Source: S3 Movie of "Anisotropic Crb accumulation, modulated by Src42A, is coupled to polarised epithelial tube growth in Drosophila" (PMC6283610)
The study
The authors examine how the tubes of the Drosophila embryonic tracheal (respiratory) system grow in length, looking at the apical polarity protein Crumbs (Crb) and the kinase Src42A at cell junctions of different orientation.

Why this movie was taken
It is one of a set of FRAP (photobleaching) experiments on longitudinal junctions (mainly parallel to the tube axis) and transverse junctions (perpendicular to it), in control and Src42A-downregulated embryos. This is a control, btlGal4; CrbGFP-C, stage 16, showing a region of the dorsal trunk, the main tracheal tube, in lateral view. The single grey channel is Crb tagged with GFP at its own locus. After about 10 pre-bleach scans, one transverse junction (the caption says a white arrow marks it) was bleached by laser; post-bleach scans were every 10 s for 14 min. Methods describe average projections of four 1 µm sections, corrected for xy drift. The file has 50 frames, so the real time per frame is uncertain. No clock or scale bar is given.

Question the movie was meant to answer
What happens to CrbGFP fluorescence at a transverse junction after bleaching, and over what time?

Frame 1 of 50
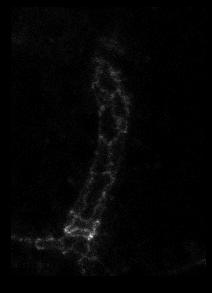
The dorsal trunk is an epithelial tube one cell thick, its cells wrapped around a lumen with their apical faces inward. At stage 16 it is still lengthening, which in the trachea depends on apical membrane growing along the tube axis. Crumbs, a transmembrane apical determinant, supports that growth. Here CrbGFP outlines the cells in a thin, beaded mesh, fitting its known enrichment in the subapical region beside the adherens junctions, while the apical faces between are dim. Longitudinal junctions run along the trunk and transverse ones cross it. The strongest signal is a pair of closely spaced transverse bands near a side branch, perhaps the narrow fusion cells that join neighbouring trunk segments, though no marker confirms this.

A steady Crb level can hide constant exchange: in other work, Crb is endocytosed, recycled and delivered anew to the apical membrane. Bleaching one transverse junction destroys its GFP fluorescence but should leave the protein in place, so any return reports unbleached CrbGFP arriving, by vesicle delivery or by diffusion along the membrane. The transverse junctions in view still carry signal, and no bleached gap can be identified, so this is probably the pre-bleach steady state. No arrow yet identifies the target.

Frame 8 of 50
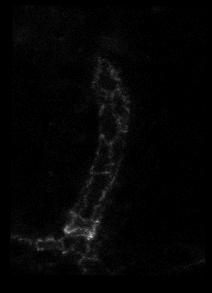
The trunk cells hold their CrbGFP pattern steady over this interval, and no junction has been bleached yet. The paired bands near the side branch stay the strongest, and the fainter transverse junction midway up the trunk keeps its signal from one side of the tube to the other. Both are still joined to continuous longitudinal junctions. The beads along the junctions shift in brightness from scan to scan without a trend, so they cannot be read as vesicles arriving or leaving. Small changes in focus and noise would look the same.

This stability supports the earlier reading of a pre-bleach steady state, and it provides the baseline: repeated scanning alone does not visibly empty a transverse junction of fluorescence. It does not show that Crb is immobile, because delivery and removal in balance would look just as constant. The cell outlines also keep their arrangement, so any tube elongation is too slow to see over these few scans.

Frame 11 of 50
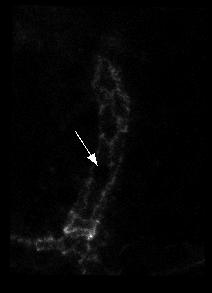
The faint transverse junction midway up the trunk has been bleached. It kept its CrbGFP through frame 10 and has lost nearly all of it one frame later, where the arrow now points. Such an abrupt, local loss fits the laser destroying GFP fluorescence rather than cells endocytosing Crb. The Crb protein and the cell contact are probably still there, since the trunk outline holds and the paired bands near the side branch keep their signal.

The longitudinal junction at the arrow's side of the target has also dimmed close to it, while the one opposite is still traceable. The bleach therefore probably reached neighbouring membrane, so Crb diffusing in from that side would have farther to travel. Fluorescence creeping in from the ends would suggest lateral diffusion, whereas return along the whole junction would fit vesicle delivery, though this resolution may not separate them. No recovery is visible yet, so this frame gives the starting point.

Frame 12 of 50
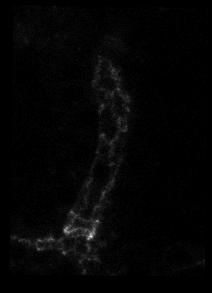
The bleached transverse junction stays dark one frame later, so unbleached CrbGFP has not yet returned there in visible amounts. No signal creeps in from either end and no bright spots appear along its length, so neither diffusion nor vesicle delivery can be favoured yet. The exchange of Crb at this contact is therefore not fast enough to refill it within one frame, probably some tens of seconds at most.

The longitudinal junction on the target's near side can be followed past the site now that the arrow is gone, but its stretch beside the target holds only about half to two-thirds of its earlier CrbGFP, while the same junction just below is undimmed. This confirms that the laser also bleached membrane next to the target, where the two junctions meet. Crb diffusing in from that side must first cross this depleted stretch, which has not refilled in one frame either. The unbroken trunk outline suggests that the cells are intact.

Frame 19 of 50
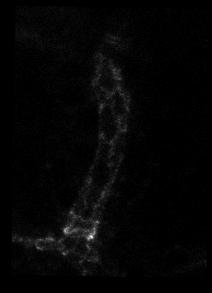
Crb at the bleached transverse junction is still not visibly replaced. Its place between the two longitudinal junctions stays dark through frame 19, with no trend above scan-to-scan flicker. General dimming or loss of focus is unlikely to explain this, because the unbleached junctions nearby and the paired bands near the side branch keep most of their CrbGFP.

If the frames span the whole 14 min evenly, one to three minutes have passed, so the exchange of Crb here is probably slower than that, or too small to see by eye. The bleached stretch of the near longitudinal junction also remains dim, at about two-thirds of its earlier level, although labelled Crb persists farther along it. No front of signal advances from there. This argues against free, rapid diffusion along the membrane, perhaps because Crb is held by its cytoplasmic partners or by Crb–Crb contacts between cells, as proposed in the salivary gland epithelium (PMC3562440). Slow vesicle delivery remains possible. A slow start to recovery cannot be told from a lasting block yet.

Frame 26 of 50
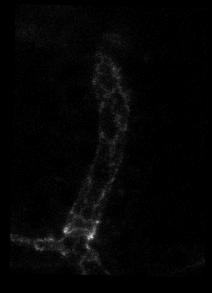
Crb exchange at the bleached transverse junction remains slow. No continuous CrbGFP line has re-formed between the two longitudinal junctions by frame 26, and the faint specks there come and go like scan-to-scan flicker. Averaged over several scans, the junction stands out from its surroundings by no more than about a tenth of its earlier contrast, which is within the variation of nearby dark apical membrane. The bleached stretch of the near longitudinal junction has not brightened either, so labelled Crb farther along it is not visibly spreading in.

At 10 s per frame, or about 20 s if the file covers the full 14 min, roughly 2.5–5 min have passed since bleaching. This longer wait strengthens the case against rapid lateral diffusion and suggests that much of the Crb here is stably held or replaced only gradually.

The paired bands near the side branch persist, but the span of the lower one has lost about a quarter of its peak signal although it was never bleached, and the branches below look somewhat different. The tissue has probably moved slightly through focus. That shift is too small to hide a large recovery at the target. Landmarks along the upper trunk now lie nearly 2% farther from the bands than at the start, perhaps the tube lengthening.

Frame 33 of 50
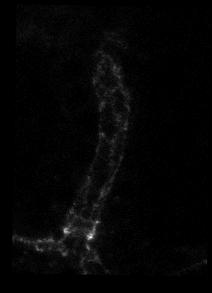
CrbGFP still has not rebuilt a continuous line at the bleached transverse junction, roughly 4–8 min after bleaching given the uncertain frame interval. Averaged over recent scans, a very faint trace lies where the junction was, with about a sixth of the lost contrast. It may be the first labelled Crb to return, but dark apical membrane elsewhere in the trunk varies nearly as much, so I cannot be sure.

This fits slow exchange, with Crb either held in stable complexes or recycled gradually. A return of half the lost Crb would stand out well above the scan-to-scan noise, so most of the labelled Crb has not come back, even though the junction was modest in brightness to begin with.

The span of the lower paired band near the side branch has faded steadily to about two-thirds of its starting peak, while its ends stay bright. A slow shift of the imaged depth toward the middle of the tube is likelier than Crb removal. The cells keep their neighbours, but landmarks along the upper trunk are now about 3% farther from the bands than at the start. The tube may be lengthening, although tilting or straightening would look similar.

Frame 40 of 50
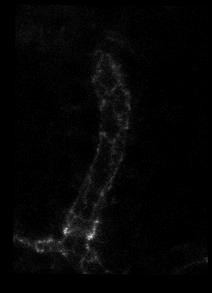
Crb exchange at the bleached transverse junction remains slow: there is still no strong, even CrbGFP line across the trunk, roughly 5–10 min after bleaching. The very faint averaged trace at its place has not grown since frame 33 and stays below about a fifth of the lost contrast. The kinked trace that runs inward from one longitudinal junction lies farther up the trunk. It is an unbleached contact between neighbouring cells, present since the first frame, so it reports nothing about recovery.

The longitudinal junctions keep their CrbGFP and look thinner and brighter in places, including stretches that were never bleached, so a focus change fits better than Crb delivery. Near the side branch, Crb signal stays concentrated at the ends of the paired bands, while the span of the lower one is down to a little over half its starting peak. The bright ends argue against general loss of Crb or GFP. Landmarks along the upper trunk now lie about 4% farther from the bands than at the start, so the tube may be lengthening slowly while this Crb fails to return.

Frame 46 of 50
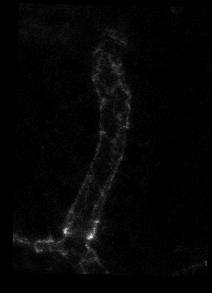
The bleached transverse junction has still not regained an even CrbGFP line, roughly 6–12 min after bleaching. Any return at its place remains below about a fifth of the lost contrast and has levelled off instead of building up. Slow exchange of Crb, or a largely stable pool, still fits. The kinked trace farther up the trunk, an unbleached contact, has weakened across the tube while its stub at the longitudinal junction stays bright.

The unbleached paired bands near the side branch offer a useful comparison. Their spans across the tube have faded further, the lower one to about half its starting peak, while their ends stay strong and the longitudinal junctions along the trunk's sides look crisper. Selective loss of Crb from these spans is possible, but the imaged sections have more probably moved toward the tube's mid-depth, where circumferential junctions are caught mainly at the edges. The same shift would hide part of any recovery at the target, so its darkness here is weaker evidence for immobile Crb than in earlier frames.

The upper trunk lies about 5% farther from the bands than at the start. Tube growth could produce this, but so could the changing depth and tilt.

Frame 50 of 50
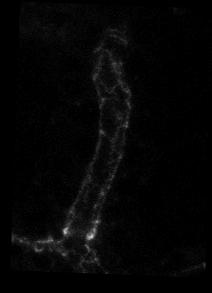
The bleached transverse junction ends the movie without a bright, even CrbGFP line, roughly 6.5–14 min after bleaching. Crb exchange at this contact has therefore stayed too slow, or too small, to restore it visibly: no more than about a sixth of the lost contrast is back, and even that is hard to tell from the variation of nearby apical membrane. Unbleached transverse contacts nearer the trunk's upper end are easier to see in these last frames, so the imaging depth is still changing, but no line appears at the target.

The paired bands near the side branch were never bleached, yet the lower one's span has lost about half its signal, so part of the darkness at the target could also come from focus. This cannot account for all of it, because the target lost nearly all its signal in the single step of the bleach, before most of that fading.

The cells keep their neighbours, while landmarks along the upper trunk end 5–6% farther from the bands than at the start. The change was gradual and spread along the trunk, which suggests tube lengthening, though tilting or straightening is not excluded. A stable Crb pool and slow recycling both still fit, and whether junction orientation or Src42A matters needs measured recovery curves from many junctions.

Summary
The dorsal trunk is an epithelial tube. In other work, Crumbs supports apical membrane growth and is maintained in tracheal cells by endocytosis and recycling to the junctional region (PMC5517075). Here CrbGFP outlined the cell contacts steadily through frame 10, with the strongest signal at paired transverse bands, possibly fusion cells. Between frames 10 and 11 the laser removed nearly all CrbGFP fluorescence from one transverse junction and about half from the adjoining stretch of the near longitudinal junction, while contacts farther away kept theirs. No clear, continuous line re-formed at the target by frame 50, about 6.5 min after bleaching at 10 s per frame, or up to 14 min if the file spans the whole series.

At most about a sixth to a fifth of the target's lost contrast returned. It appeared gradually by about frames 31–38, did not build up further, and is barely above the variation of nearby dark apical membrane. Crb exchange at the target was therefore slow or limited. A gradual shift of imaging depth makes the late frames less certain.

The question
The movie answers this partly. CrbGFP at the transverse junction drops abruptly at frame 11, shows no measurable return for the next several frames, and regains no more than a small part by frames 26, 40 or 50. A return of half the signal would have been visible, so fast, near-complete exchange within the first few minutes is excluded for this junction. After that the evidence weakens, because even the unbleached lower paired band loses about half its signal across the tube by the end. The movie gives no reliable half-time or mobile fraction and cannot separate diffusion from vesicle delivery. In the companion control movie a bleached longitudinal junction regained roughly a third of its lost brightness over a similar number of frames. That is more than here, but it is one junction in another embryo, so it suggests, and does not establish, an effect of orientation. This movie says nothing about Src42A.

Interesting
1. The bleached stretch of longitudinal junction beside the target also stayed dim through frame 26, so its Crb is not quickly refilled either. It brightened later, but unbleached stretches of the same junction brightened too, so a focus change explains it at least as well as Crb delivery. Bleaching both orientations in one cell, with a second membrane marker and full stacks, would test whether they differ.

2. The paired bands lose signal across the tube steadily but stay bright at their ends. Crb could be leaving these spans or gathering at their ends, but a shift toward mid-tube is more likely. Deeper stacks with a junction marker and a fusion-cell marker would separate these and identify the cells.

3. Landmarks along the upper trunk end 5–6% farther from the bands than at the start, in a gradual change spread along the trunk. The imaged field does not widen, so simple rescaling is unlikely. The tube may be lengthening while Crb turns over slowly. Confidence is moderate to low, because tilt, straightening or changing depth could contribute. Tracking cell vertices in 3D over longer periods would test it.

